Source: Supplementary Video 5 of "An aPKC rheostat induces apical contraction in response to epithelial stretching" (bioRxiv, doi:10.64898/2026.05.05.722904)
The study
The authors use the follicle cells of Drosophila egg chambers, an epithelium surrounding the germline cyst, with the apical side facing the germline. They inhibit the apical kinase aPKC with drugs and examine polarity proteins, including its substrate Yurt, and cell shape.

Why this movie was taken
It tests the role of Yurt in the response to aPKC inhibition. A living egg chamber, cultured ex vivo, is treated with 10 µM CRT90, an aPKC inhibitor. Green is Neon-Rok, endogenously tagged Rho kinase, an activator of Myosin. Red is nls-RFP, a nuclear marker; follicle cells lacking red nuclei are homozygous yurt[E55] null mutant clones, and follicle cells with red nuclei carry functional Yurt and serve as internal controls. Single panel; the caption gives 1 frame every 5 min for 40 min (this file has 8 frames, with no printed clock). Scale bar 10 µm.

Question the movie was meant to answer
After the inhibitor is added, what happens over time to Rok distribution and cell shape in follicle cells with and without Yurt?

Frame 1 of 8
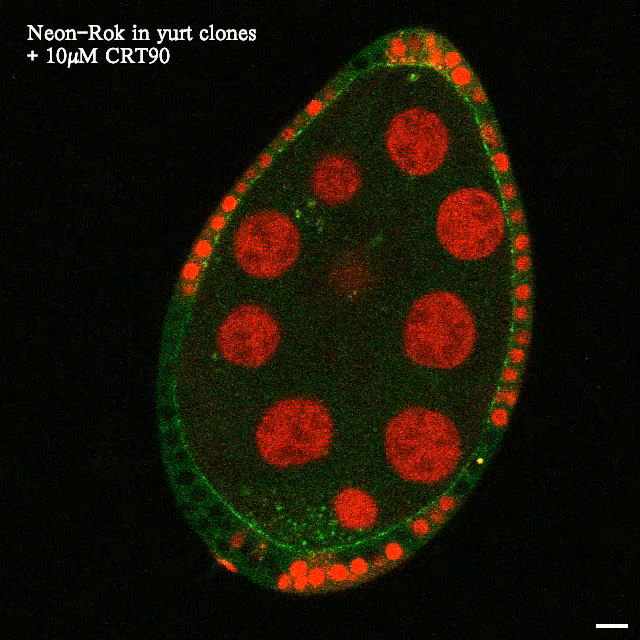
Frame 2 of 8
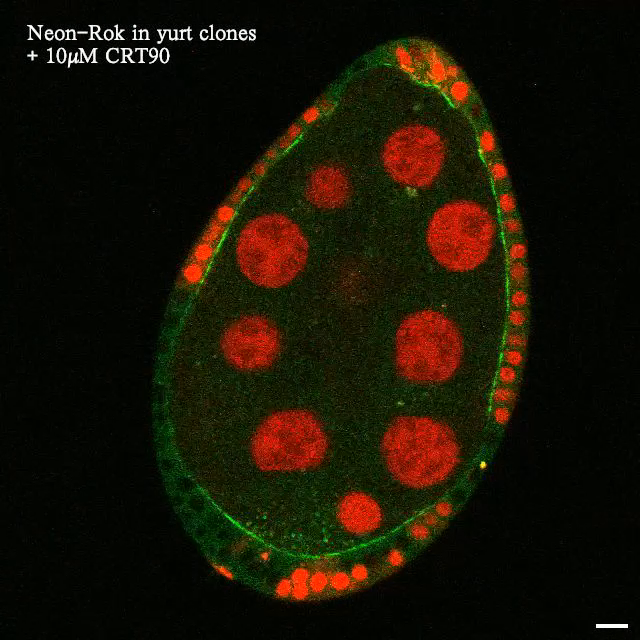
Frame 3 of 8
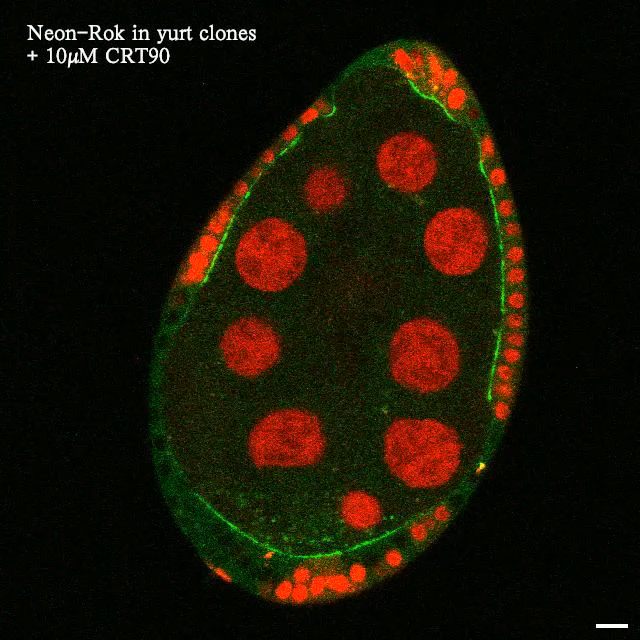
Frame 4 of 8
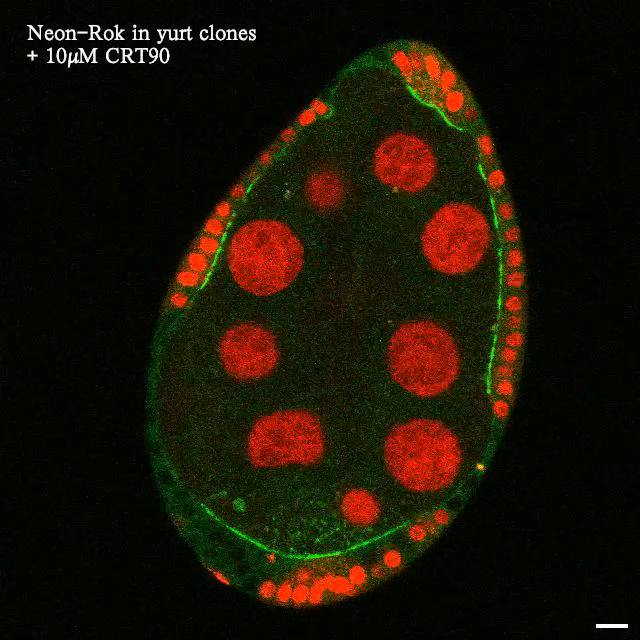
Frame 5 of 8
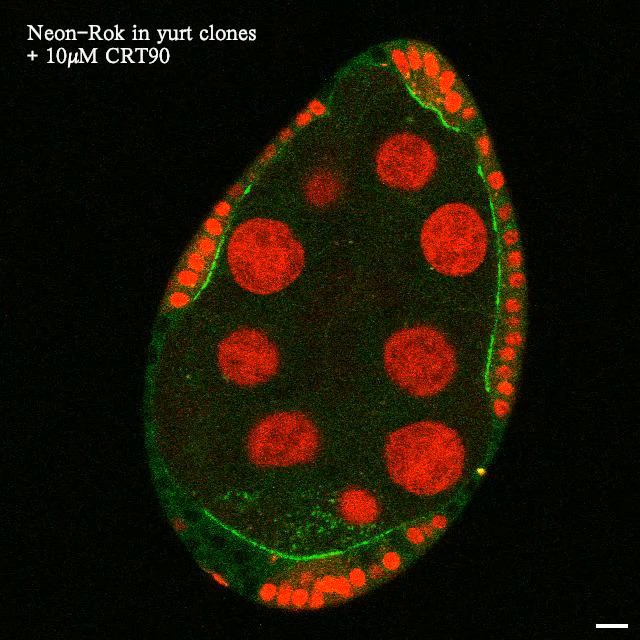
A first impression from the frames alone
The large clone thins by half or more without clearly lengthening in the section, whereas the smaller clone does lengthen. Seen: the mutant epithelium thins strongly. The control nuclei bordering the large clone keep almost the same separation from each other and from the chamber tip. The gap at the smaller clone widens, roughly by a quarter by eye, as the long control flank draws back. If control contraction simply stretched mutants along the section, both clones should lengthen as they thin. Inference: the large clone may be stretched mainly around the circumference, lose volume, pass material toward the thick mutant cells at the broad end, or flatten because its own apical contractility collapses against germline pressure. A control nucleus that entered the section at its border around frame 4 could hide some retreat. This qualifies the passive-stretching reading in the earlier notes.

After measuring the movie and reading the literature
Large mutant patch thins without getting longer
In one fly egg chamber treated with an aPKC blocker, a large patch of cells lacking Yurt halves in height in its middle without lengthening overall in the optical slice, whereas a smaller patch lengthens by about a third; the slice cannot show why, and stretching out of view or unequal behaviour within the large patch could each explain it.

What could not be tested comes first. Deciding how the large clone thins needs three-dimensional membrane outlines, and this file is one drifting section of one chamber. A substitute test, whether the edge of the bright Rok line follows fixed cells, came out against relying on it.

After aPKC inhibition, follicle cells with Yurt load Rok apically and contract, and yurt-null cells are reported to be stretched by them. The first reader saw that the large null clone thins without lengthening, unlike the small one. That holds for the two clones measured. The large clone's border nuclei are 371 px apart in frame 1 and 376 in frame 8 while its middle falls from 21 to 10 px in height. The small clone goes from 105 to 140-143 px and thins equally. One qualification favours the reader's own caveat: the original border nucleus retreats early, separation reaches about 400 px in frame 2, and a control nucleus then enters the section.

The inference is undecided. The large clone is not uniform. Its forward part is thin; its posterior part, beside the oocyte, is tall with a bright Rok line. Split at that line, the forward part lengthens 16-24% and the posterior part shortens by a quarter, which would hide stretching along the section. But the frame-1 edge is diffuse: moving it between 540 and 600 px gives +1% to +45%, and area change from +10% to -41%. In control cells the far end of the same line wanders by about 35 px while its nucleus hardly moves. The edge may be oocyte border. The direction of the split survives in all 24 settings; its size does not.

Section area in a fixed window over the middle falls 46%, and 25% in the small clone as a whole. Out-of-plane stretch, volume loss or cell flow could account for it. The section itself shifts, since nurse nuclei on that side shrink while others grow, and movie S4 suggests that length and height in a section can part company.

I do not claim that yurt-null cells contract. The posterior Rok ridge starts at 107, peaks at 127 and ends at 102, while flank controls rise by about two thirds or more.

The paper shows this chamber in Fig 5A,B and reports stretching; I found no clone measurements. Position-dependent follicle cell flattening and Yurt's role in constriction are known. What remains is a measured caution: in one clone of two, thinning is not matched by net lengthening in the section.

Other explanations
1. Mainly circumferential stretch of the whole large clone: about 25%. For: fixed-window area loss, entry of control nuclei at the border. Against: no z data; nothing seen directly.
2. Focus or tilt change as main cause: about 10%; certain as a contributor. Nurse nuclei on the clone's side shrink (3039 to 1744; 4325 to 1827 px), others grow (4711 to 5859; 3593 to 5075), one new appears. Against: both clones thin steadily; perimeter changes only about 1%.
3. Cell volume loss, cell flow into the thick zone, or active collapse against germline pressure: about 15% together. Not excluded; no direct evidence for any.
Separate question, whether the Rok edge marks fixed cells: about 50% that it does not (oocyte border, or progressive Rok loss). For: line borders the oocyte and is bright before most of the response (107, against 84 and 76 in flank controls); edge wanders in control cells; Fig 4C shows bright Myosin around the oocyte. Against: one unlabelled nucleus beside the edge shifts from about 570 to 600 px, but by eye and across 5-min gaps.

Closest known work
- Nearest: the source preprint 10.64898/2026.05.05.722904 (opened, passages). Same chamber, stretching reported. Left as new: measured absence of net lengthening in one clone against +33-36% in the other.
- PMC8282337 (opened, passages): Yurt drives Myosin-dependent apical constriction in follicle cells, opposed by aPKC. Explains failure to contract; the passages read do not describe stretched clones.
- PMC5868995 (opened, passages): follicle cells flatten under strain while posterior cells contacting the oocyte become columnar. Position dependence is thus known; no yurt clones in the passages read.
- PMC7703951 and PMC3839891 (search openings only): nurse cell pressure and flattening; Lulu in Shroom-induced constriction.

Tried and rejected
- My first conclusion, that the two-zone split largely explains the paradox, was weakened by the edge test: +1% to +45%, and the control end of the Rok line moves relative to its nucleus.
- Automatic apical tracing failed over the thick zone; ridge depth was used there. The yellow speck in the small clone was bridged by interpolation.
- Mutant nuclear spacing: rejected, nuclei unresolved in frame 1 from 350 to 490 px.
- S4 as a second example of passive stretch: rejected. By eye the control border moves from about 320 to 235 px with a posterior landmark near 625, but height stays about 20 px; entry of cells into the section is inferred.
- The mutant patches near the tip were not measured.
- Frame 6 is compression-smoothed; no result rests on it alone.

